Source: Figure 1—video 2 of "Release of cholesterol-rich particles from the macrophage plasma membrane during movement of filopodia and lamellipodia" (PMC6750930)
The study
Earlier scanning electron microscopy (SEM) showed ~30-nm particles on the substrate around cultured mouse macrophages. The authors combine live-cell imaging with SEM of the same cells to study how the particles get there.

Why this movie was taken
It is the live-cell half of a live-then-SEM pair. Thioglycollate-elicited peritoneal macrophages from wild-type C57BL/6 mice were plated on poly-D-lysine-coated gridded glass-bottom dishes, with no drug treatment mentioned. No fluorescent marker is mentioned; the view is greyscale, apparently transmitted light (Zeiss LSM800, 20×/0.80 objective, 37 °C, 5% CO2). Single panel. Images were taken every 5 min for 24 h; this movie shows the final 15 h. The file repeats frames (458 frames, about 155 distinct). No clock or scale bar is visible in the first and last frames. According to the legend, a white arrow marks the cell later imaged by SEM, a red arrow marks a region of its edge chosen by the authors, and a white box marks the area later imaged by SEM. The ~30-nm particles are too small to be resolved here.

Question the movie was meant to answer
What do the cell and its edge do over these hours, particularly in and around the area later examined by SEM?

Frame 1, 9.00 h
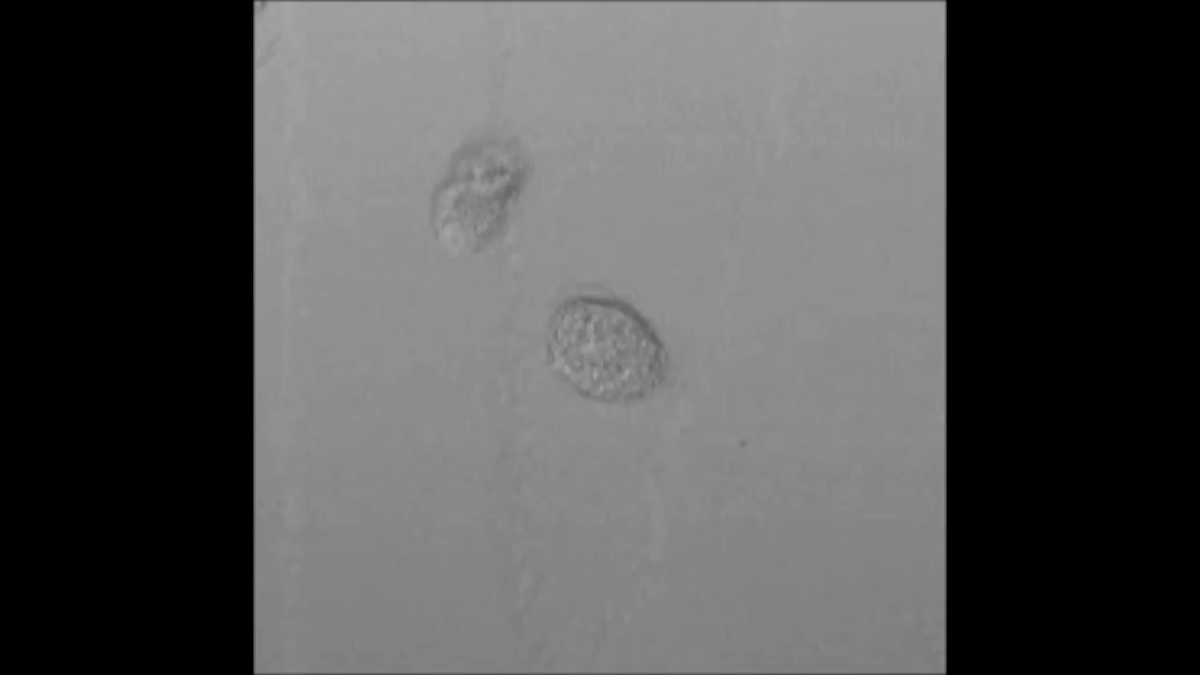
These are inflammatory macrophages, recruited into the mouse peritoneum by thioglycollate and now held on glass coated with poly-D-lysine, a positively charged polymer that binds the negatively charged cell surface. In macrophages generally, branched actin pushes out thin lamellipodia, integrin-based contacts anchor them, and actomyosin contraction pulls the edge back. Each cycle of spreading and withdrawal brings membrane into contact with the substrate and then peels it away. The experiment asks whether this edge history explains where ~30-nm particles are later found by SEM. They could be left by membrane that once lay there, or released into the medium and settle from it; this movie can supply only the history of contact.

At this point the more central macrophage is compact and oval, its body packed with granular texture that is probably vesicles, lysosomes and lipid droplets, though nothing here is labelled. Its margin is mostly smooth, with a faint thin fringe beyond the thick body on the side away from the open substrate below, perhaps a small lamella. Its neighbour is lobed, with a rounded, vacuole- or bleb-like swelling at one end; it could also be two cells in contact. Neither cell has a broad spread lamella, and no arrow yet identifies the SEM target. A single frame cannot show whether either is migrating.

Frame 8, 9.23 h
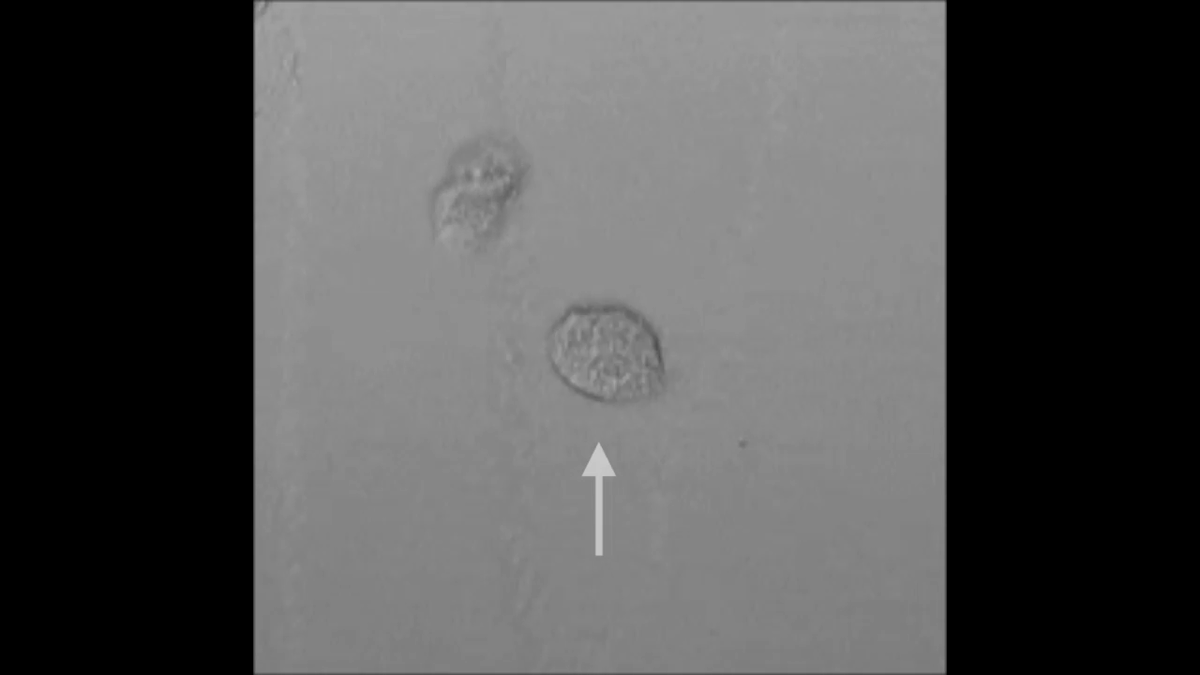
The central macrophage, now identified by the white arrow as the cell later imaged by SEM, is remodelling its edge without moving off. Its body keeps essentially the same footprint over about 14 minutes, so it remains anchored, while its outline goes from a smooth oval to a more angular shape, flatter on the side facing the neighbour's end of the field and pointed at the opposite corner. The faint fringe of 9.00 h is no longer distinct. Local actomyosin tension between adhesion sites probably straightens the margin, though a small focus change could also sharpen it.

At 9.13 h a curved, ruffled border stands about a third of a cell diameter beyond the target's neighbour-facing flank, and by 9.23 h it has gone. It curves around the target, not the neighbour, so it is probably the front of a very thin lamella that folds back within minutes, although no join to the body is visible. Fainter beaded lines that run past both cells stay put; they belong to the substrate, probably the grid of the dish, and should not be read as membrane.

Granules inside the target cell rearrange, and a ring-like outline emerges that may be the nucleus or a vacuole. The neighbour's rounded swelling becomes less distinct, which would fit a retracting bleb or a change of focus. No sustained spreading or retraction has begun.

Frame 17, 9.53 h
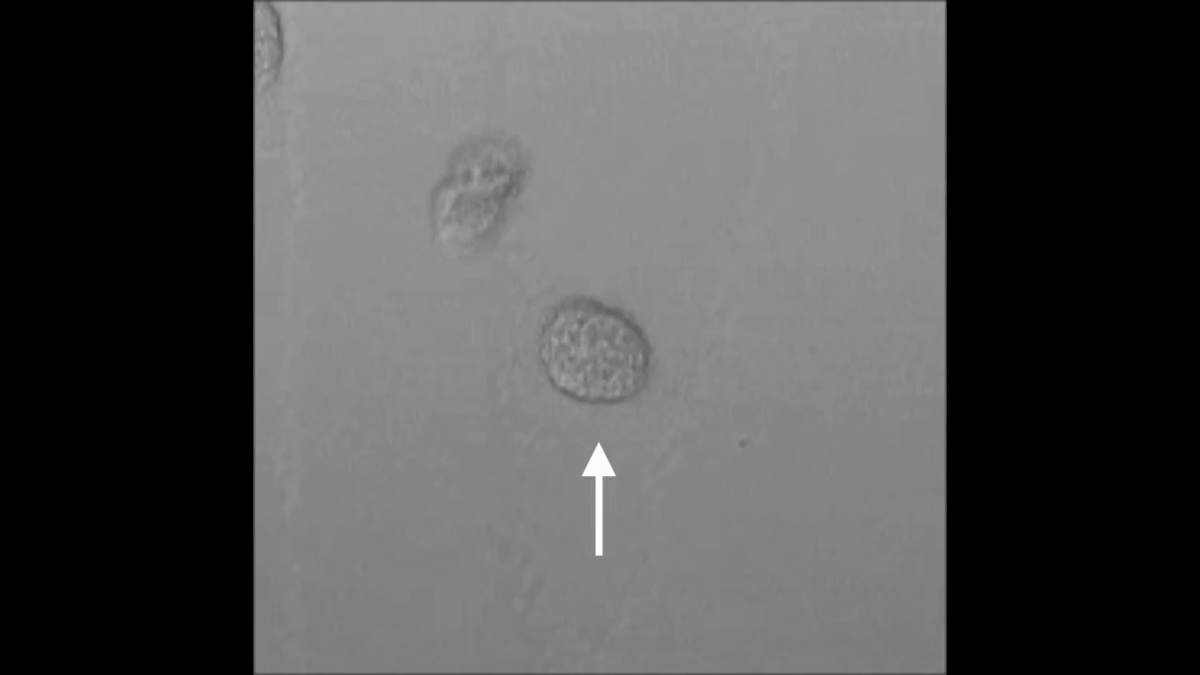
The target macrophage draws in its pointed corner and becomes rounder, shifting slightly toward the neighbour. The corner persists, and briefly looks sharper, until about 9.39 h. It then shortens over roughly the next 10 minutes, while the opposite margin edges outward by less than the corner withdraws. The speck on the substrate stays put, so the cell itself has moved. Adhesions at that corner probably released and actomyosin contraction pulled the edge in, exposing a narrow strip of substrate that the cell appeared to cover. Nothing visible stays behind at this resolution.

The margin facing the neighbour becomes scalloped, with a low fringe that suggests small actin-driven ruffles but no broad lamella. The ring-like outline is lost among the granules, so its identity stays open.

The neighbour's rounded swelling is distinct again, so its earlier fading was probably focus rather than bleb retraction. Another cell has entered at the field's edge beyond it, showing that some macrophages here are migrating.

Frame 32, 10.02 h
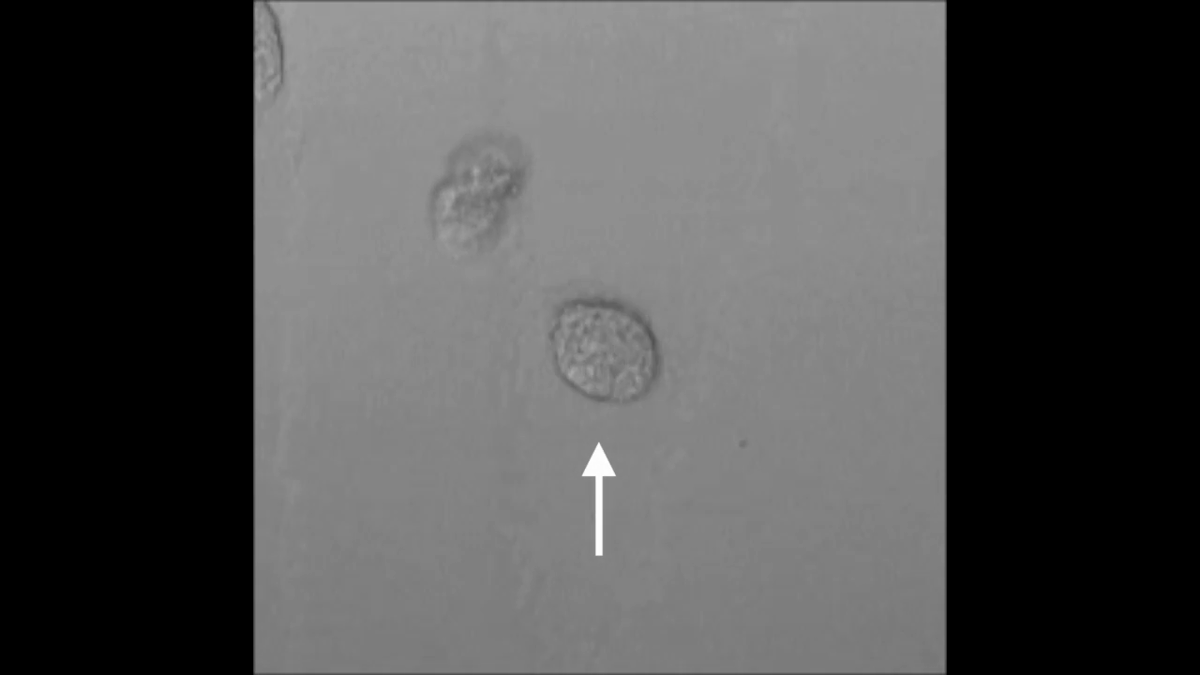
The target macrophage probably extends a very thin lamella that this contrast barely registers. At about 9.79 h, a faint curved edge lies roughly a third of a cell diameter beyond the thick body, on the flank next to the neighbour-facing side. It is gone by 9.85 h, and other faint arcs appear nearer the neighbour by 9.92 h. That fits actin-driven ruffles or a lamella that extends and folds back within minutes, although the join to the body is not visible. My earlier "no broad lamella" was therefore too firm: the cell may touch more substrate than its thick outline shows.

The body sways toward that flank until about 9.85 h, then shifts back past its starting position, ending about a tenth of a diameter away. Competing adhesion and contraction would produce this rocking without sustained migration.

A rounded compartment becomes distinct inside the margin farthest from the neighbour from 9.92 h; it may be a vacuole, a macropinosome or the nucleus. The neighbour stays anchored.

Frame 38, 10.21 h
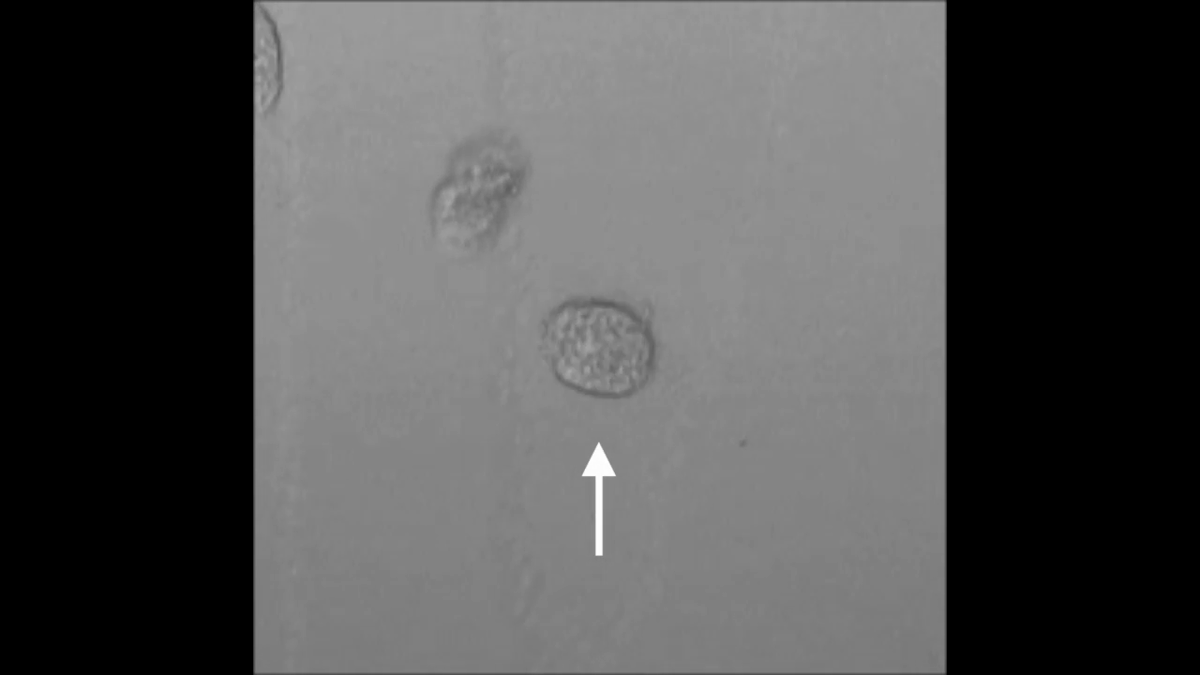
The target macrophage is still probing the substrate with membrane too thin to register clearly. At 10.12 h, faint nested arcs lie about a third of a cell diameter beyond the flank on the neighbour's side. By 10.21 h they have largely faded, while the body's margin on that flank has become frilled and has edged outward slightly. This recurrence strengthens the case for a thin lamella whose ruffles fold back within minutes, probably through actin assembly followed by retraction. The arcs' connection to the body is still unresolved, so how much substrate the cell touched and then exposed remains uncertain.

The margin farthest from the neighbour draws in slightly, so the body shifts by less than a tenth of its diameter. A small, irregular projection also appears on another shoulder by 10.21 h, perhaps a ruffle or bleb. The rounded compartment is lost among the granules by 10.12 h, so it may have moved out of focus or been only a chance arrangement of granules. The neighbour stays in place.

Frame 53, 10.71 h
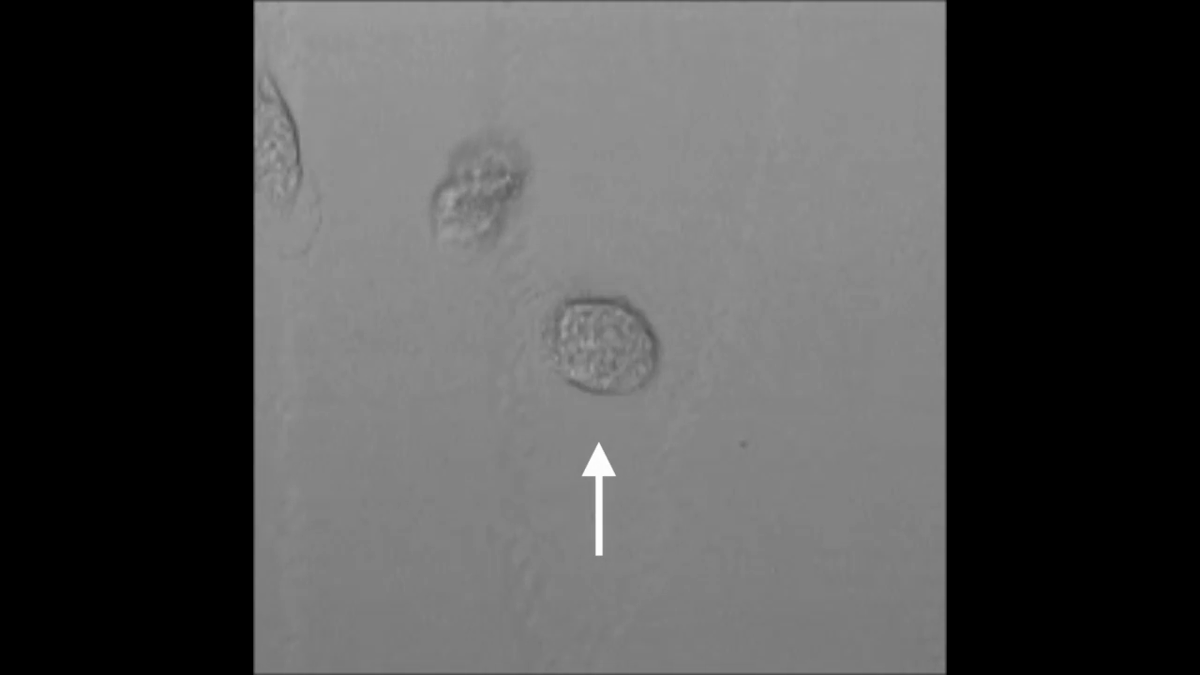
The macrophage at the field's edge is migrating, and it shows how a faint arc can mark the front of an attached lamella. Its thick body advances by roughly one target-cell diameter in half an hour. A faint ruffle lies ahead of it at 10.54 h, and by 10.71 h a thin, rounded sheet visibly joins the front of the body, while the opposite end tapers. Actin assembly probably drives the sheet forward, with adhesion and rear contraction bringing the body after it.

By analogy, the target cell's arcs are more likely its own lamella or ruffles. At 10.44 h they stand out about a third of a diameter beyond the neighbour-facing flank; they fade by 10.54 h, then reappear weakly. Yet its body stays almost in place, so this probing is not yet converted into migration. The thick margin there has drawn in slightly, leaving a low fringe. The neighbour remains anchored.

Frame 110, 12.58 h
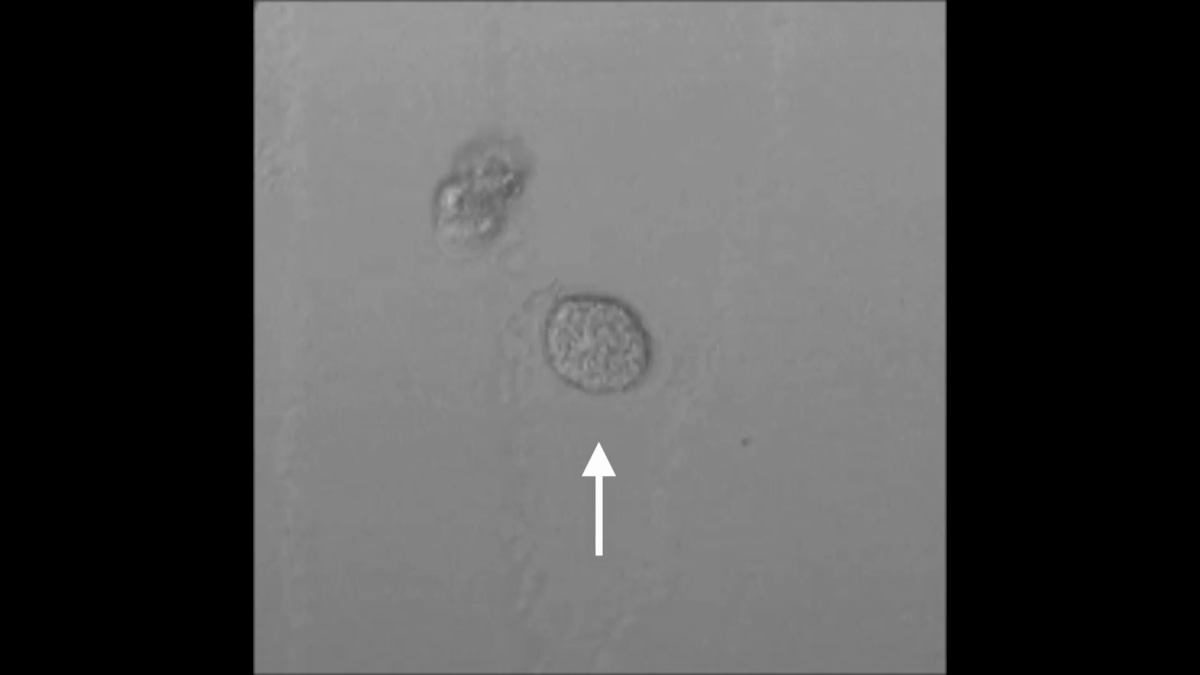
The target macrophage keeps a thin lamella on its neighbour-facing flank and repeatedly reshapes the edge, while its body makes one large, brief swing. A curved border stands out at 11.04 h, is scalloped by 11.33 h, and is barely visible at 11.63 h. At 11.95 h it returns as an angular sheet that appears to join the body, which largely settles whose membrane the earlier arcs were. At about 12.1 h the body lurches away from the neighbour by about a fifth of its diameter within one 5-min frame, with no lamella visible on the flank it leaves, and comes back over the next two frames as nested arcs reappear there. That fits cell body pulled across adhesions that do not let go. By 12.58 h a small curled ruffle lies close to the body with a fainter edge beyond. Actin-driven protrusion and folding back probably alternate here, but a flat sheet can lose contrast, so fading need not mean the substrate was exposed.

The migrating macrophage reverses. Its front lamella is no longer distinct by 11.33 h as the body advances; the body then withdraws and has left view by 12.58 h. The beaded texture where it lay is mostly a fixed line that continues along substrate the cell never reached, so it is not evidence of membrane left behind; slight extra ruffling suggests that a thin edge of the cell may still lie there. The neighbour stays anchored.

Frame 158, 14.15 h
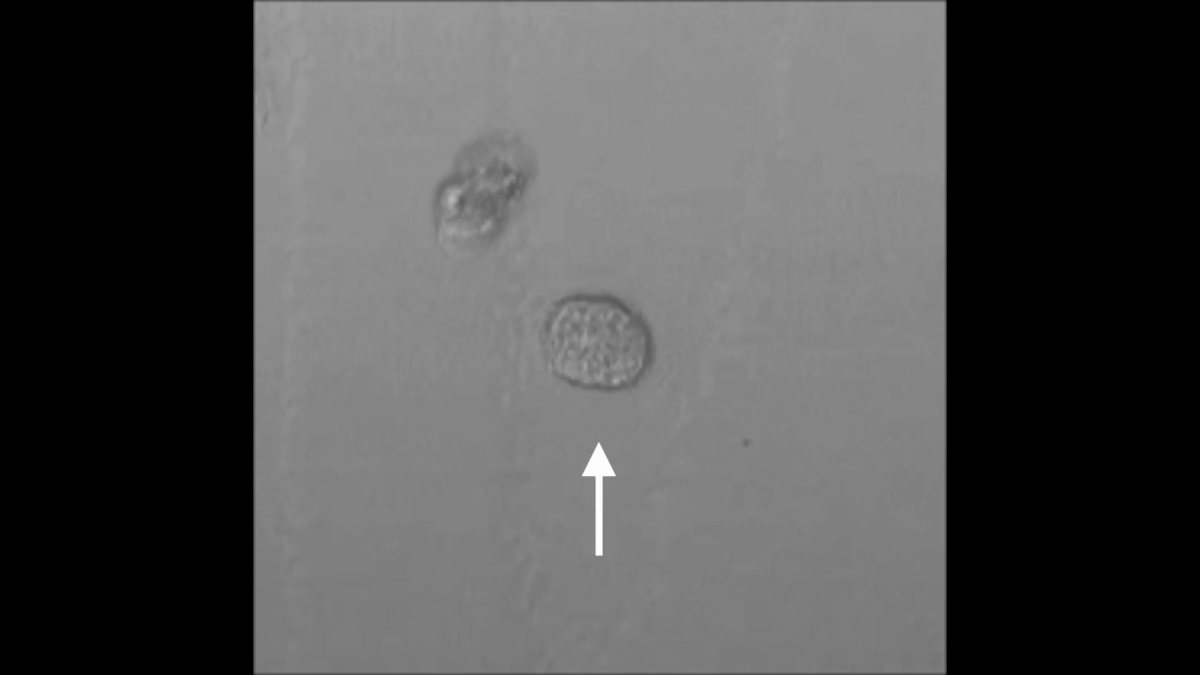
The target macrophage keeps cycling its neighbour-facing edge without migrating. The curled ruffle of 12.58 h is gone by 12.84 h, leaving a finely frilled body margin. At 13.37 h a faint, angular border again lies well beyond the thick body, and by 13.63 h the visible ruffling is close against it. By 13.89 h that margin is nearly smooth, and a low fringe is back by 14.15 h. Actin-driven extension followed by folding back probably explains this, and the return to the same flank suggests the cell's protrusive activity stays biased there. The same strip of substrate may therefore be touched repeatedly, though how much is exposed each time remains unclear.

The body is angular at 12.84 h and a rounder oval by 14.15 h while its length barely changes, consistent with shifting cortical tension on lasting adhesions. At 14.12 h a small hooked fringe appears at the far end and is gone by 14.15 h, so that side can also protrude briefly. The wavy line farther out on that side does not move or change and is a mark on the substrate, not a second cell edge. The neighbour stays anchored. The migrating cell's body has not returned, although ruffled membrane flickers at the field's edge where it left.

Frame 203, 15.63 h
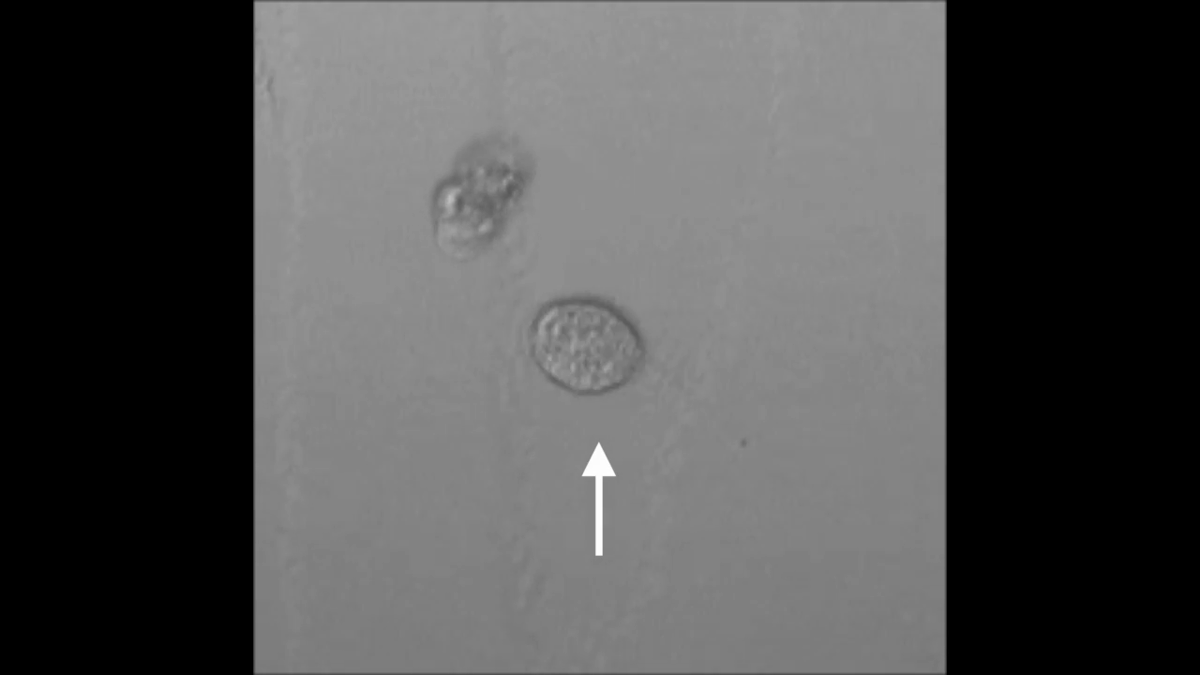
The target macrophage adds edge activity on the flank away from the neighbour, then draws that side in and slides toward the neighbour. A faint arc lies just beyond the far flank at 14.38 h, and the body margin there becomes ragged by 14.65 h and tapers to a blunt point by 15.14 h. So far, thin borders stand out on the neighbour-facing flank in about two-thirds of the frames and on the far flank in about one in seven, so the bias toward the neighbour's side is real but not exclusive.

A faint ruffle-like arc reappears on the neighbour's side at 15.37 h. Just before 15.63 h the body moves about a seventh of its diameter that way within one 5-min frame and becomes a smooth oval. Renewed protrusion there, with adhesion release and actomyosin contraction at the far side, would explain this brief polarised step. Faint streaks close to the withdrawn margin at 15.63 h may be retraction fibres or a thin lamella still attached; those farther out coincide with a fixed mark on the substrate, so the exposed area remains uncertain. The neighbour stays anchored.

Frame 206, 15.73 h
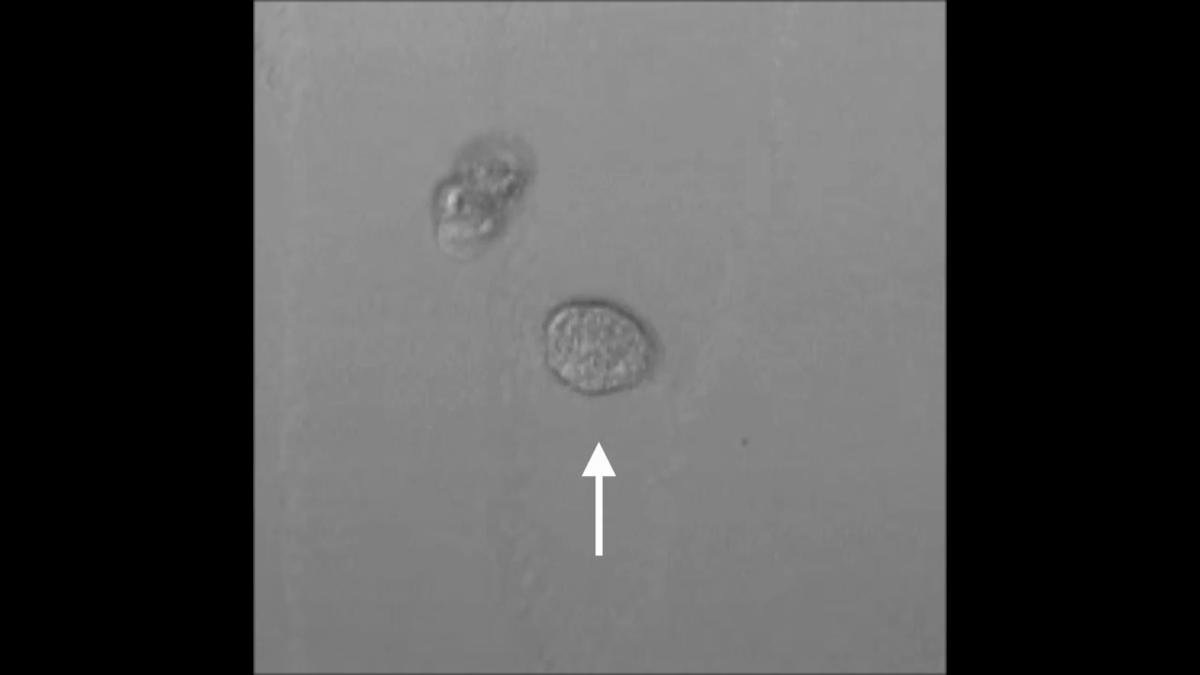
The target macrophage undoes its last step. In about six minutes its thick body slides back away from the neighbour by roughly a tenth of its diameter, while the neighbour and the substrate speck stay put, so the cell itself moved. The neighbour-facing margin retreats about twice as far as the thick far margin advances, so the body also shortens slightly as it is pulled across. That would fit a cell body pulled to and fro by actomyosin over adhesions that persist, with the balance of adhesion and tension now favouring the far side.

The far margin gains a soft, blurred fringe, perhaps a small ruffle. The faint lines just outside the withdrawn neighbour-facing margin match a fixed mark on the substrate, so they do not show membrane left there; nor do they show that the strip is bare. The "polarised step" I described at 15.63 h was therefore one swing of the cell's rocking, not the start of migration.

